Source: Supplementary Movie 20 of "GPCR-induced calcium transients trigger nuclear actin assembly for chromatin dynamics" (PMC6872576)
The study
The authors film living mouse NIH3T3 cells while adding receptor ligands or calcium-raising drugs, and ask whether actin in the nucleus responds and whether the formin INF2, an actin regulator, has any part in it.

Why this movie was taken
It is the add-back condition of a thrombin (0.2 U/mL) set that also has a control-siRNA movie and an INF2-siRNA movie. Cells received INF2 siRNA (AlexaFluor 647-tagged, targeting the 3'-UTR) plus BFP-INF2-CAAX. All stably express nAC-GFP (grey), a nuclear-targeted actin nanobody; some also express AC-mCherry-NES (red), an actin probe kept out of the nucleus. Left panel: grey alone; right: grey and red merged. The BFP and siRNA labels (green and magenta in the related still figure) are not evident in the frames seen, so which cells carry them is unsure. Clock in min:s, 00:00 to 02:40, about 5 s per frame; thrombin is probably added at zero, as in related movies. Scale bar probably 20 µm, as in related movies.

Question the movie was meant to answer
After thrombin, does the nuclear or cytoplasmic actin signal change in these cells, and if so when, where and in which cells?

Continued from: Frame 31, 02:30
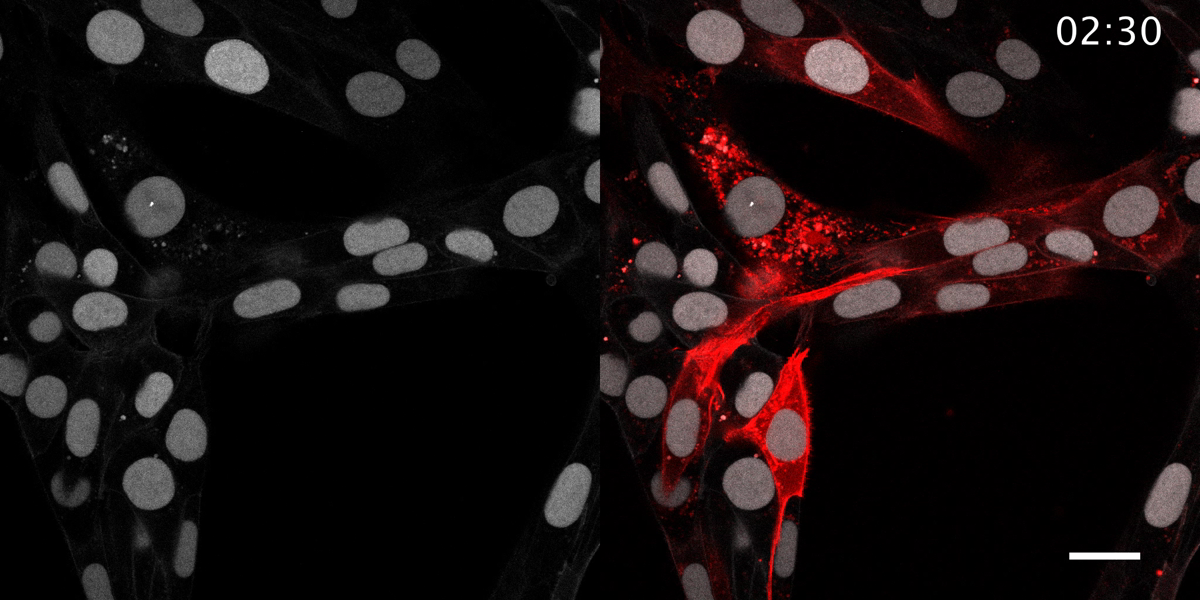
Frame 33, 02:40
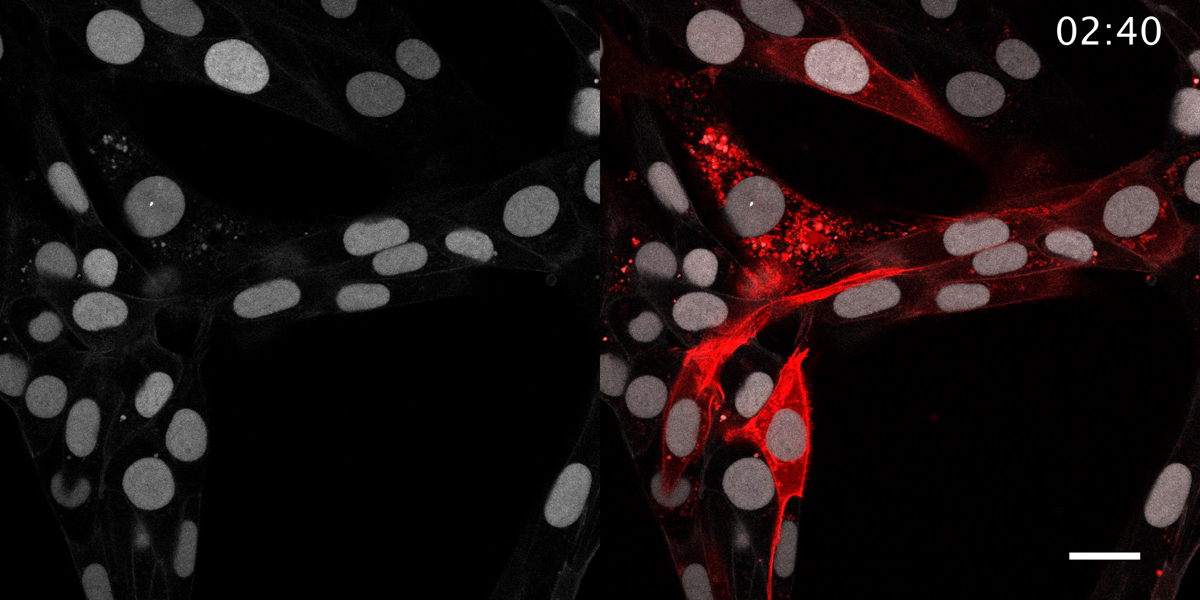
The cells end the movie at rest, with no visible change in either actin pool over these last 10 seconds. The responding nuclei keep an even nAC-GFP fill, and AC-mCherry-NES stays in the cortex and fibres of the triangular cell. In the large cell with the nuclear spot, the AC-mCherry-NES puncta only jostle, as vesicles would, and the spot itself has lasted from before any response to the end.

For the movie's question, four nuclei gave a single, reversible burst: grain appeared at about 15 to 20 seconds, filaments were clearest at about 25 to 35 seconds, and the fill was even again by about 01:00 to 01:10 in three and by about 01:40 in the triangular cell. In several labelled cells, cytoplasmic actin moved from the edge to around the nucleus from 00:15 and back by about 01:45. Assembly that starts within seconds and reverses on its own suits brief activation of existing proteins, probably by calcium, rather than new gene expression. Such a response is possible in this condition, but without the BFP label it cannot establish rescue by INF2-CAAX.

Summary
At rest, these fibroblasts keep nuclear actin mostly unassembled, and nAC-GFP fills their nuclei evenly. Thrombin receptors are known to release calcium from the ER, and in other cells calcium activates ER-bound INF2 to build actin while the cortex thins (PMC5140269). Here several cells responded almost together. Between 00:15 and 00:20 four of about 29 nuclei turned grainy: the triangular cell at the lower edge of the strand junction, two nuclei at the field border, and one beyond the spread cell. Filaments were clearest at about 00:25 to 00:35. Three of these nuclei were even again by about 01:00 to 01:10; the triangular cell's stronger mesh held until about 01:00, was half gone at 01:10 and gave an even fill by about 01:40. From 00:15, AC-mCherry-NES also brightened around nuclei and weakened at the edges of the triangular, spread and strand-end cells, stayed so until about 00:55, and reversed by about 01:45. The strand-end and spread cells did this without a visible nuclear mesh. All then held steady to 02:40, and the elongated cell's stress fibres changed little after 00:05.

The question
Yes, in a minority of cells: both actin signals changed after thrombin, beginning at about 15 seconds. Nuclear actin formed a transient mesh in four nuclei, and cytoplasmic actin moved from the edge to around the nucleus in several labelled cells before returning. Compare 00:10 with 00:15 for onset, 00:30 for the peak, 01:10 for partial decline, and 01:50 and 02:40 for recovery. By the same texture criterion, about 20 of 44 nuclei respond in the companion control-siRNA movie and none of 45 with INF2 siRNA alone, so these few responses fit partial rescue by INF2-CAAX. Neither BFP nor siRNA can be seen, though, and uneven knockdown could give the same bursts. Rescue needs those labels and more cells.

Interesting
First, the triangular cell's nuclear mesh built in about 15 seconds but took over a minute to disappear, while the other three nuclei cleared within about 35 to 45 seconds of their peak. Slow filament turnover, lingering calcium or a stabilising nanobody could explain the asymmetry. I am confident of the timing, not its cause. Simultaneous calcium imaging and lower probe levels would help.

Second, the strand-end and spread cells exchanged edge actin for perinuclear actin without a visible nuclear mesh, so the two pools need not respond together. Their nuclear response may be too weak to resolve, or may need a higher nuclear calcium level or INF2 at the inner nuclear membrane, where it has been found with SUN2 (PMC11549082). I am confident of the perinuclear gain and edge loss, less of the absence of fine nuclear filaments. Nuclear and cytoplasmic calcium sensors with z-stacks could test this.

Third, one large nucleus held a compact bright spot from 00:00 to 02:40, unaffected by thrombin. It could be a stable actin rod, a cofilin-rich aggregate or clumped nanobody. I am sure it persists, not that it is actin. Phalloidin and cofilin staining, photobleaching and a GFP-only control would distinguish these.

